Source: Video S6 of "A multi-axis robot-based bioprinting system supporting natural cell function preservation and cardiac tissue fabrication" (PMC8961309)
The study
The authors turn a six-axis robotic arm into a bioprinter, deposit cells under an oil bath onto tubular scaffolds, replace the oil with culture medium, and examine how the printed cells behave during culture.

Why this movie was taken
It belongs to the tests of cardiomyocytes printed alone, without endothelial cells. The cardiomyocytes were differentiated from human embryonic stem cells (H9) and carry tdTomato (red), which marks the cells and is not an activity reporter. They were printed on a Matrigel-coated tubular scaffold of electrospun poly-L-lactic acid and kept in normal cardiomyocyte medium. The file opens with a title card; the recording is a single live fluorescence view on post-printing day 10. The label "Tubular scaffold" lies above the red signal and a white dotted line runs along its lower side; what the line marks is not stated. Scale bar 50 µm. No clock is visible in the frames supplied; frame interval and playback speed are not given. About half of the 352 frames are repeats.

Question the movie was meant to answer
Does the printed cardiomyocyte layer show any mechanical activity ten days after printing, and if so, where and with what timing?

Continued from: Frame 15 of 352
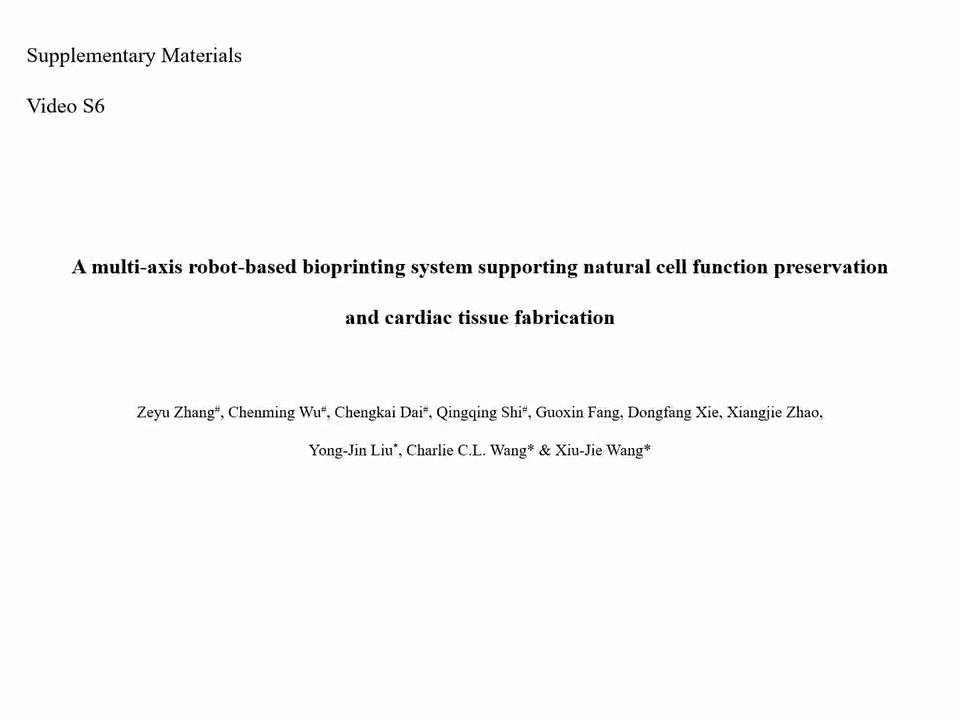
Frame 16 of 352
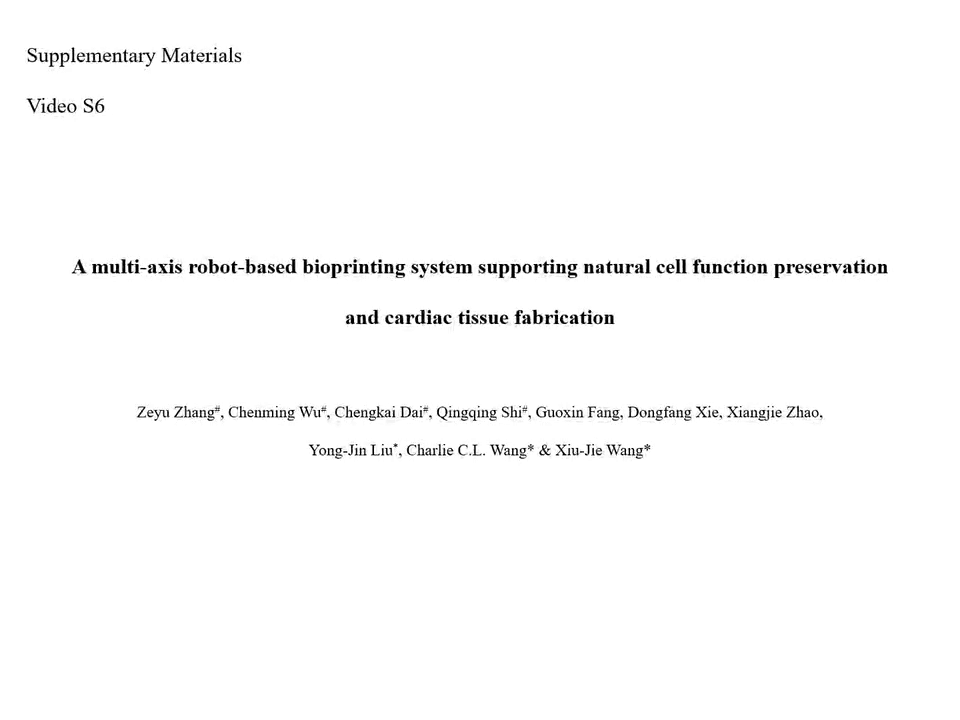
The printed cardiomyocytes are still out of view, and the title card has stopped changing, so this interval gives no evidence that the day-10 layer is beating, resting or silent. The static card is not a quiescent phase of the tissue, and any count of beats or measure of rest between them can begin only once labelled cells appear.

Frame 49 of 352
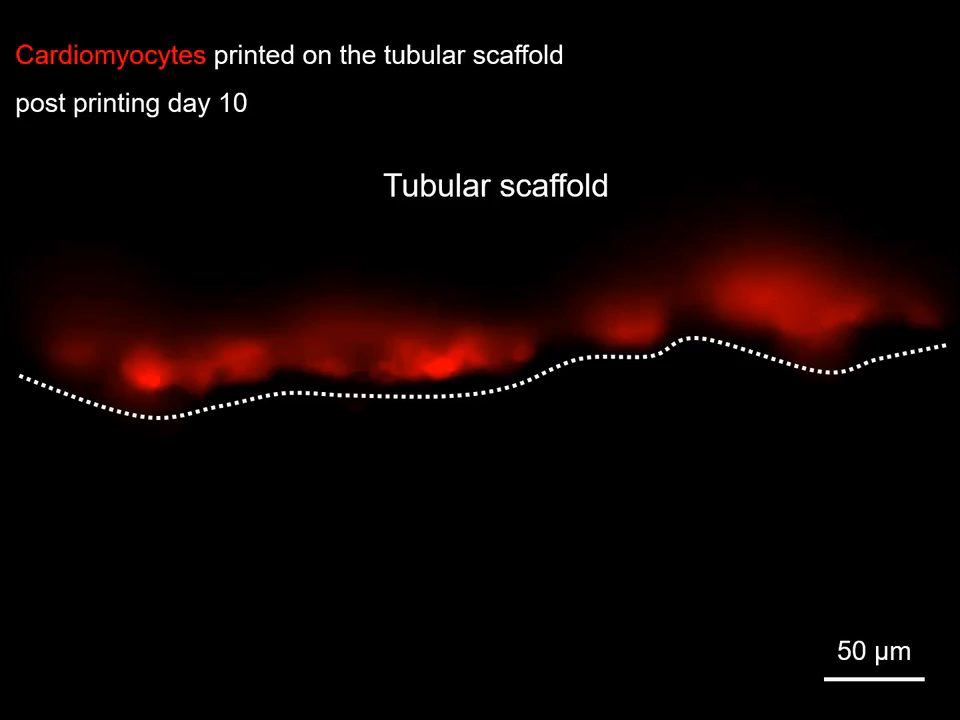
The printed cardiomyocytes are now in view and still occupy the tube on day 10, as an uneven band of tdTomato-filled cells about 450 µm long beside the labelled scaffold. The retained label suggests that many cells kept intact membranes, since ruptured cells generally lose soluble fluorescent protein. It does not show that they are excitable.

The cells form compact bright clusters joined by fainter stretches, with a dim break between the longer run and the clusters beyond it. Cardiomyocytes in culture often gather into such aggregates as cadherin contacts pull neighbours together, though uneven deposition or cell loss could also leave this pattern. The hazy signal on the scaffold side probably comes from cells on the curved wall outside the focal plane, so the dim break may not be a true gap.

If it is real, it could separate two electrically independent groups. One view cannot show contraction, so this is only a reference position for judging later movement.

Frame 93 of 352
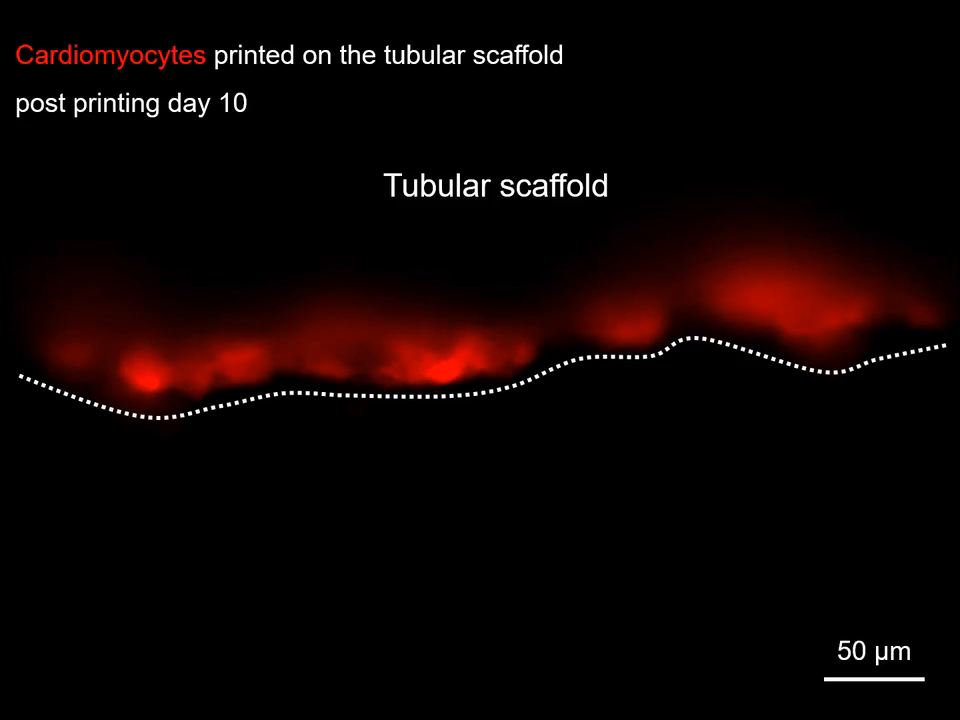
The longer run of cardiomyocytes is beating. Its central cluster starts drawn in, returns toward the dotted line by frame 58, then pulls away and returns three more times, with pulls beginning near frames 63, 76 and 86. It is back near the line at 93. Each full pull carries it about 2.5 µm away from the line and 2 µm toward the cluster at the far end of the run, which shifts slightly the opposite way. This convergence, in which neighbours approach each other and part again, is what shortening sarcomeres would produce, so the drawn-in pose is probably contraction and the pose near the line rest.

The far-end cluster moves about 1 µm in step with the central one. Beyond the dim break, the large group slides about 1.5 µm along the tube toward the longer run in the same pulls, while the smaller cluster next to the break barely moves. Stage drift would have carried that cluster too.

The outlines fall away in a single frame but come back in steps in two of the pulls, as expected if calcium release is abrupt and its removal slower. The tissue on both sides of the break could be electrically coupled, or the large group could be tugged passively.

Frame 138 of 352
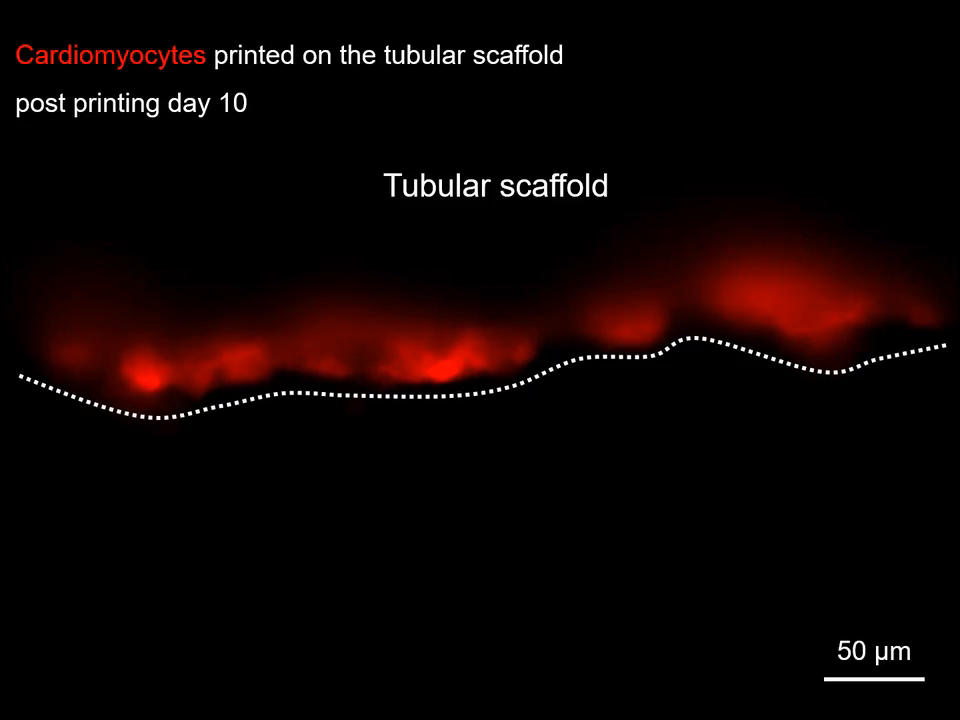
The cardiomyocytes keep beating. The central cluster contracts four more times, with pulls beginning near frames 99, 109, 124 and 134, and settles back near the dotted line after each of the first three. At 138 it is only partway home, so this last view catches the muscle relaxing from the fourth pull. Between pulls, stretched titin, cell contacts and matrix attachments probably help return the cells to the same resting place.

The pulls come every 10–15 frames but look unequal, from about 1.3 to 2.5 µm away from the line. The recording holds each image for several frames and so gives only a few distinct images per beat. A shallow pull may therefore be a full contraction caught early or late, and cannot be taken as a weak beat.

The far-end cluster and the large group beyond the dim break move in time with the central cluster on the deeper pulls, the latter by about 1.3 µm along the tube. The small cluster next to the break stays almost still. The shared timing fits electrical coupling across much of the field, though mechanical pulling could also link the groups.

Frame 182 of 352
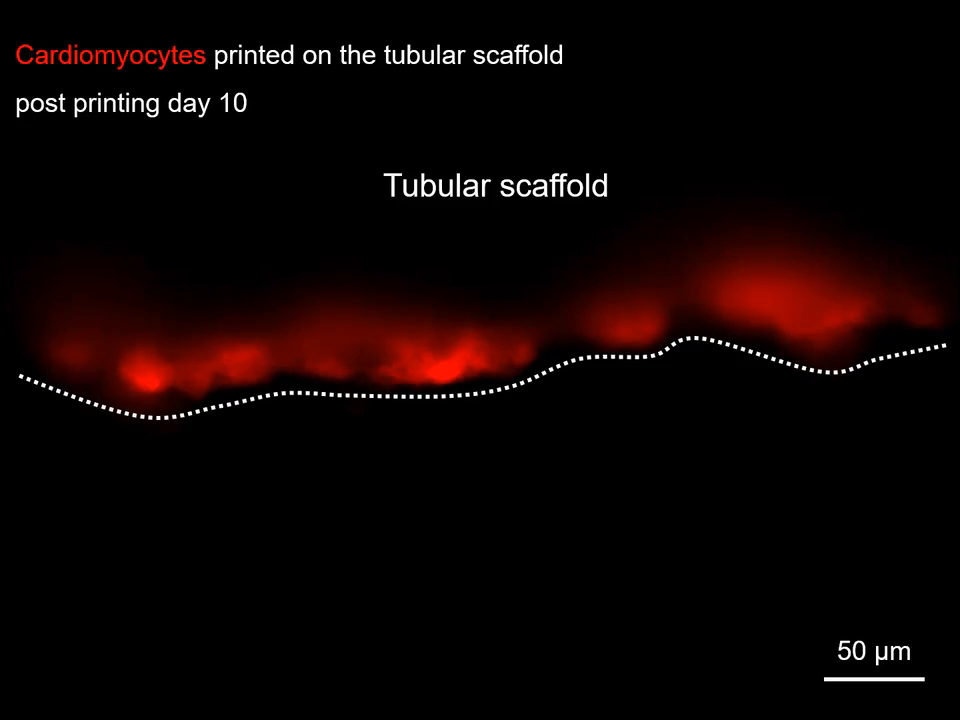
The cardiomyocytes go on beating at a fairly steady pace. The central cluster finishes relaxing by frame 140, contracts again near 147, 160 and 174, and is at rest beside the dotted line at 182. The spacing of 13–14 frames, counted from the preceding pull, suggests that a pacemaker is firing repeatedly.

Two of the pulls carry the cluster about 2.5 µm away from the line, and the third looks shallower, probably because it was caught between its extremes. After the pull at 147 the cells come back in stages over several frames, whereas each pull begins in one step, which again fits slower calcium removal than release.

Full return to the resting pose after every pull argues against a sustained contracture, in which calcium overload or ATP depletion keeps cross-bridges engaged. The far-end cluster and the large group beyond the dim break pull in the same frames as the central cluster. If they are coupled, the delay between them is shorter than one frame, so the site where the beat starts cannot be seen.

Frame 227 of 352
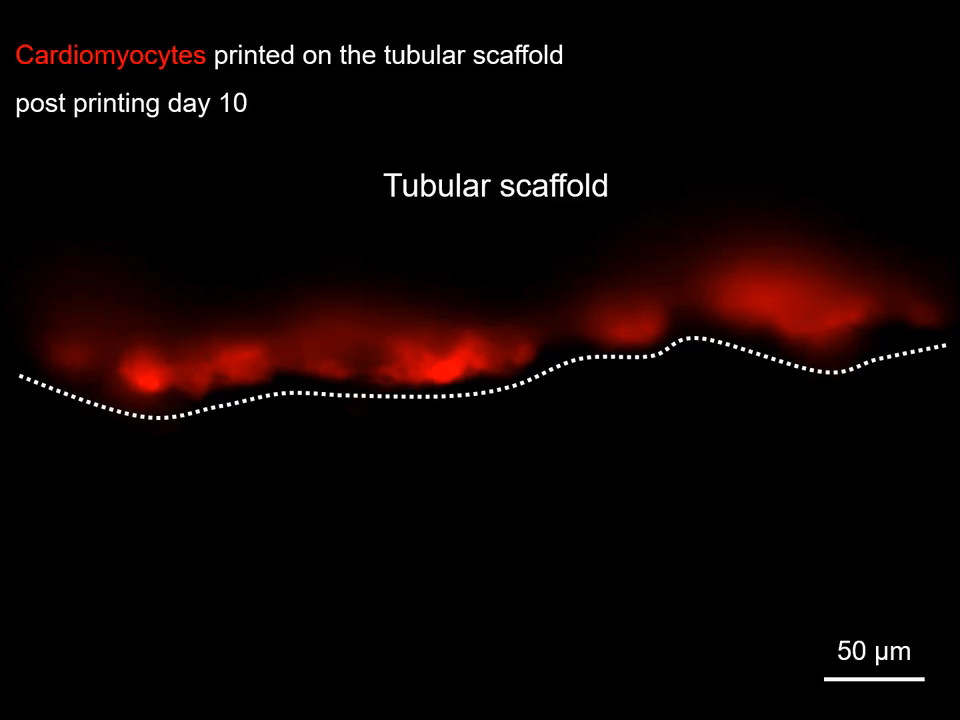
The cardiomyocytes contract four more times, with pulls of the central cluster beginning near frames 183, 195, 207 and 221, and they are resting again at 227. The intervals of 9–14 frames continue the same rhythm, so there is no long silent period here.

The apparent size of the pulls differs widely, from about 2.3 µm at 183 to about 1.1 µm at 207. Real variation is possible in stem-cell-derived cardiomyocytes when calcium stores refill unevenly between beats. The sparse sampling is a simpler explanation, because a brief peak can fall between two recorded images.

The far-end cluster shortens with the central one, and the large group beyond the dim break slides toward the longer run in the deeper pulls, while the small cluster next to the break hardly moves. The resting outline is regained each time, so the attachments appear to stretch and recoil without slipping or detaching.

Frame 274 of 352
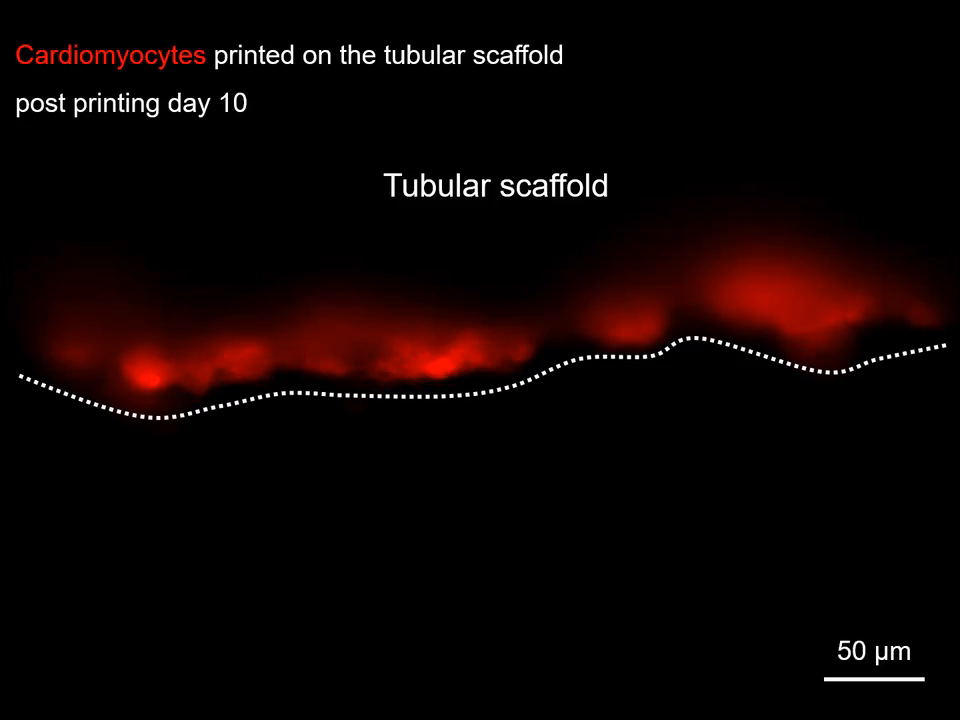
The cardiomyocytes keep their rhythm. The central cluster contracts near frames 231, 243, 258 and 269, and at 274 it is still held in its drawn-in pose, about 2.5 µm away from its resting place beside the dotted line. The pull at 258 appears in only one frame, which shows how easily a beat could be missed or look weak in this recording.

At 274 the central cluster also lies closer to the middle part of the run than it does at rest. In full pulls the two approach by about 2.5 µm across roughly 100 µm of tissue, a local shortening of about 2–3 %. That is modest for muscle, as expected if immature myofibrils pull against stiff polymer fibres, and some of the motion may be out of the focal plane.

The far-end cluster moves about 1 µm in the same frames. The large group beyond the dim break shifts about 1.5 µm toward the longer run, with no visible lag, while the small cluster next to the break stays nearly in place. Drift of the whole field is therefore excluded, but joint excitation and passive pulling of the large group are not told apart.

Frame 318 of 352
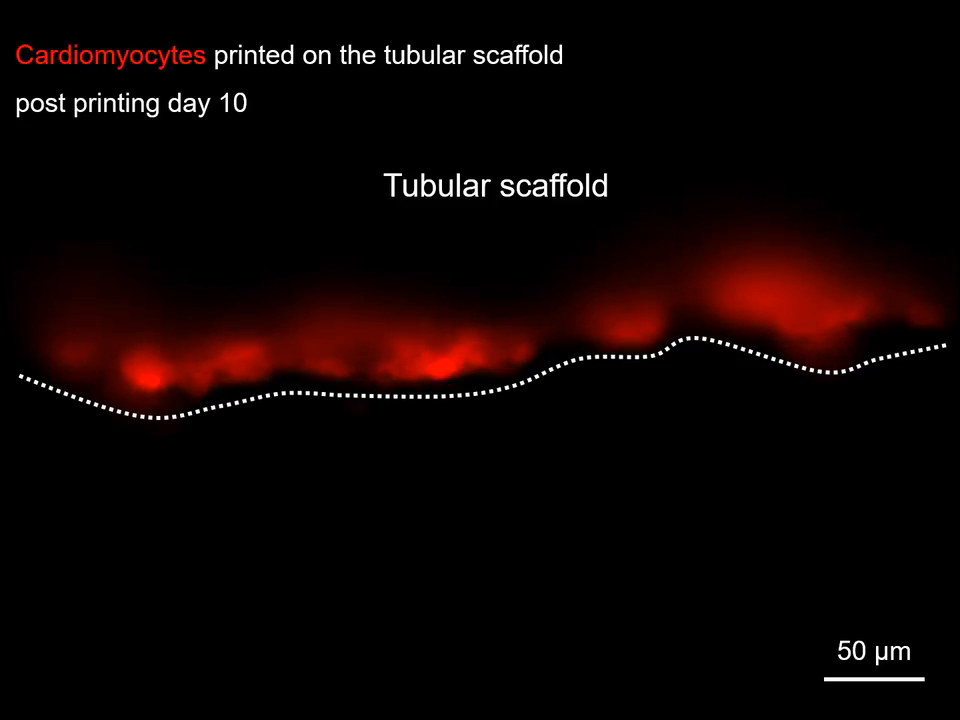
The cardiomyocytes relax from the long pull at the start of this interval and then contract four more times, near frames 283, 293, 305 and 315. At 318 the central cluster is still drawn in, away from the dotted line. The intervals of 10–14 frames match the earlier ones, so the rhythm neither speeds up nor fades in this recording.

The brightest part of the cluster spreads toward the line at rest and becomes smaller and more compact when it retreats. The cells therefore deform instead of just sliding, as shortening myofibrils would make them do, although tilting through focus could add to the change.

Pulls again begin in a single frame, and the returns from those at 293 and 305 pass through intermediate positions. The far-end cluster and the large group beyond the dim break move with the central cluster in the deep pulls. The small cluster beside the break moves only a few tenths of a micrometre, so it may be non-muscle, firmly anchored or moving along the line of sight.

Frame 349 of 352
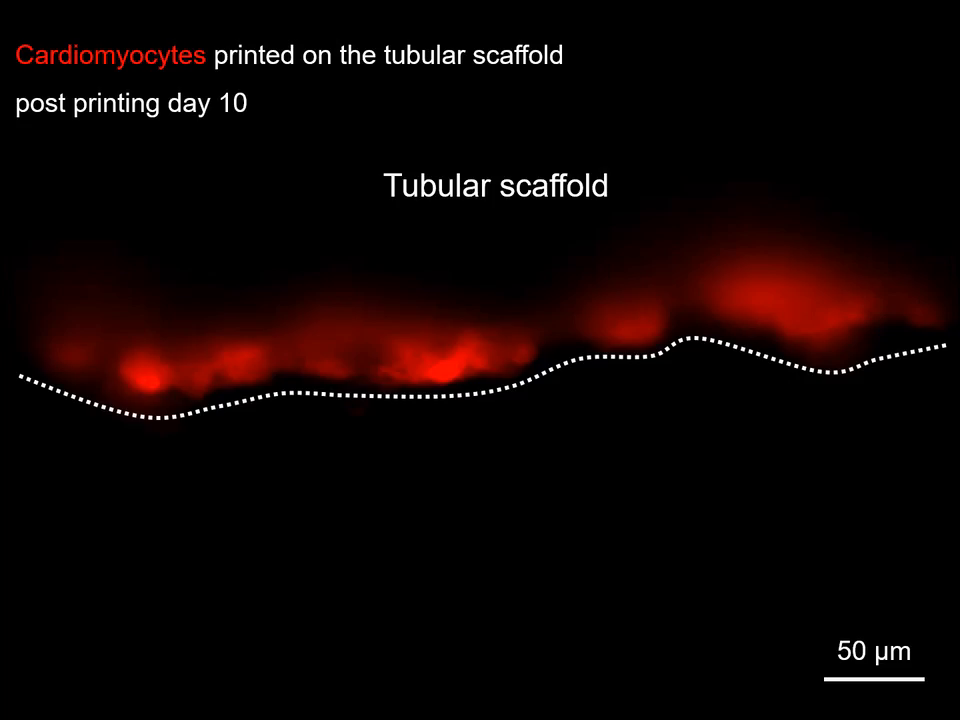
The cardiomyocytes relax in stages from the preceding pull by frame 324, contract twice more near 330 and 341, and rest again beside the dotted line at 349. Both pulls carry the central cluster about 2.5 µm away from the line in one step, and both returns pass through intermediate positions. Fast pull and slower return fit calcium-driven shortening followed by calcium removal.

Counted from frame 63, the central cluster has now made 24 pulls, one about every 12 frames (range 9–15). Some of that spread must come from the sparse images, and a faster true rhythm sampled unevenly cannot be ruled out. Without a time scale the rate in beats per minute is unknown.

The far-end cluster and the large group beyond the dim break share this timing to the last beat, whereas the small cluster next to the break stays almost still. The cells end in the resting arrangement they occupied between earlier beats, without lasting contracture or detachment. This supports recurring, near-synchronous contraction across most of the field on day 10, with the order of activation unresolved.

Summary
Human cardiomyocytes pull on one another and on the Matrigel-coated fibres when calcium activates their sarcomeres, and recoil when calcium is removed. Because tdTomato reports neither calcium nor voltage, movement is the only evidence of activity here. No clock is visible, so times are frame numbers.

The title card lasts until frame 48. From frame 49, a roughly 450 µm band of labelled cells is present, gathered into clusters with a dim break. The central cluster of the longer run starts drawn in, then pulls away from the dotted line and returns throughout the recording. The 24 pulls from frame 63 on come about every 12 frames (range 9–15), with no long pause. A full pull carries it about 2.5 µm away from the line and 2 µm toward the far end of the run, whose cells move the opposite way. The two sides approach by about 2.5 µm over 100 µm, so the tissue shortens. The far-end cluster moves about 1 µm in step. The large group beyond the break slides 1.3–1.6 µm toward the longer run in the same pulls, while the small cluster next to the break barely moves. The cells return to the same resting arrangement (frames 93, 182 and 349), without visible detachment or lasting contracture. Active shortening is the likeliest cause, but the excitation behind it was not observed.

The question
Yes, the printed layer is mechanically active on day 10. It shortens and relaxes repeatedly from frame 49 to the end. Opposed movement of neighbouring parts and a nearly still small cluster rule out stage drift, and repeated return to one pose rules out migration.

The activity is strongest in the central cluster, weaker toward the far end of the run, and present in the large group beyond the break. The groups move in the same frames, so any delay between them is shorter than the recording can show, and the site where beats start is unknown. In hESC-derived cardiomyocyte layers conduction of 3.5–12 cm/s has been measured (PMC5339708), which would cross this field in about 4–13 ms. Each image is held for several frames, leaving only a few distinct images per beat, so the varying size of the pulls and part of the variation in spacing may be sampling, and a faster true rhythm is possible. Playback speed is unknown, so there is no rate in beats per minute. Without an unprinted control, preservation of normal function is not shown.

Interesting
1. The large group beyond the dim break moves in time with the longer run, although the small cluster between them stays almost still. It may be electrically coupled through cells out of focus, or tugged passively toward the run; the small cluster may be non-muscle, firmly anchored or moving along the line of sight. I am sure of the shared timing, but not its cause. Fast calcium imaging, then staining for troponin T and connexin 43, would separate these.

2. Retreat from the dotted line is probably the contraction. Neighbouring parts converge during it, almost every pull begins in one frame, and about half of the returns pass through intermediate positions. Relaxation slower than contraction was also measured in single stem-cell-derived cardiomyocytes (PMC3984432). My confidence is fairly high, limited by the sparse images. High-speed imaging with a calcium dye would show which pose follows the calcium rise, and blebbistatin should abolish the movement.

3. The cells sit in compact clusters instead of an even sheet. Cadherin-driven aggregation could concentrate force; uneven deposition or cell loss could look the same. The pattern is clear, its origin a guess. Imaging from day 0 to day 10, with viability staining and N-cadherin blockade, would test this.

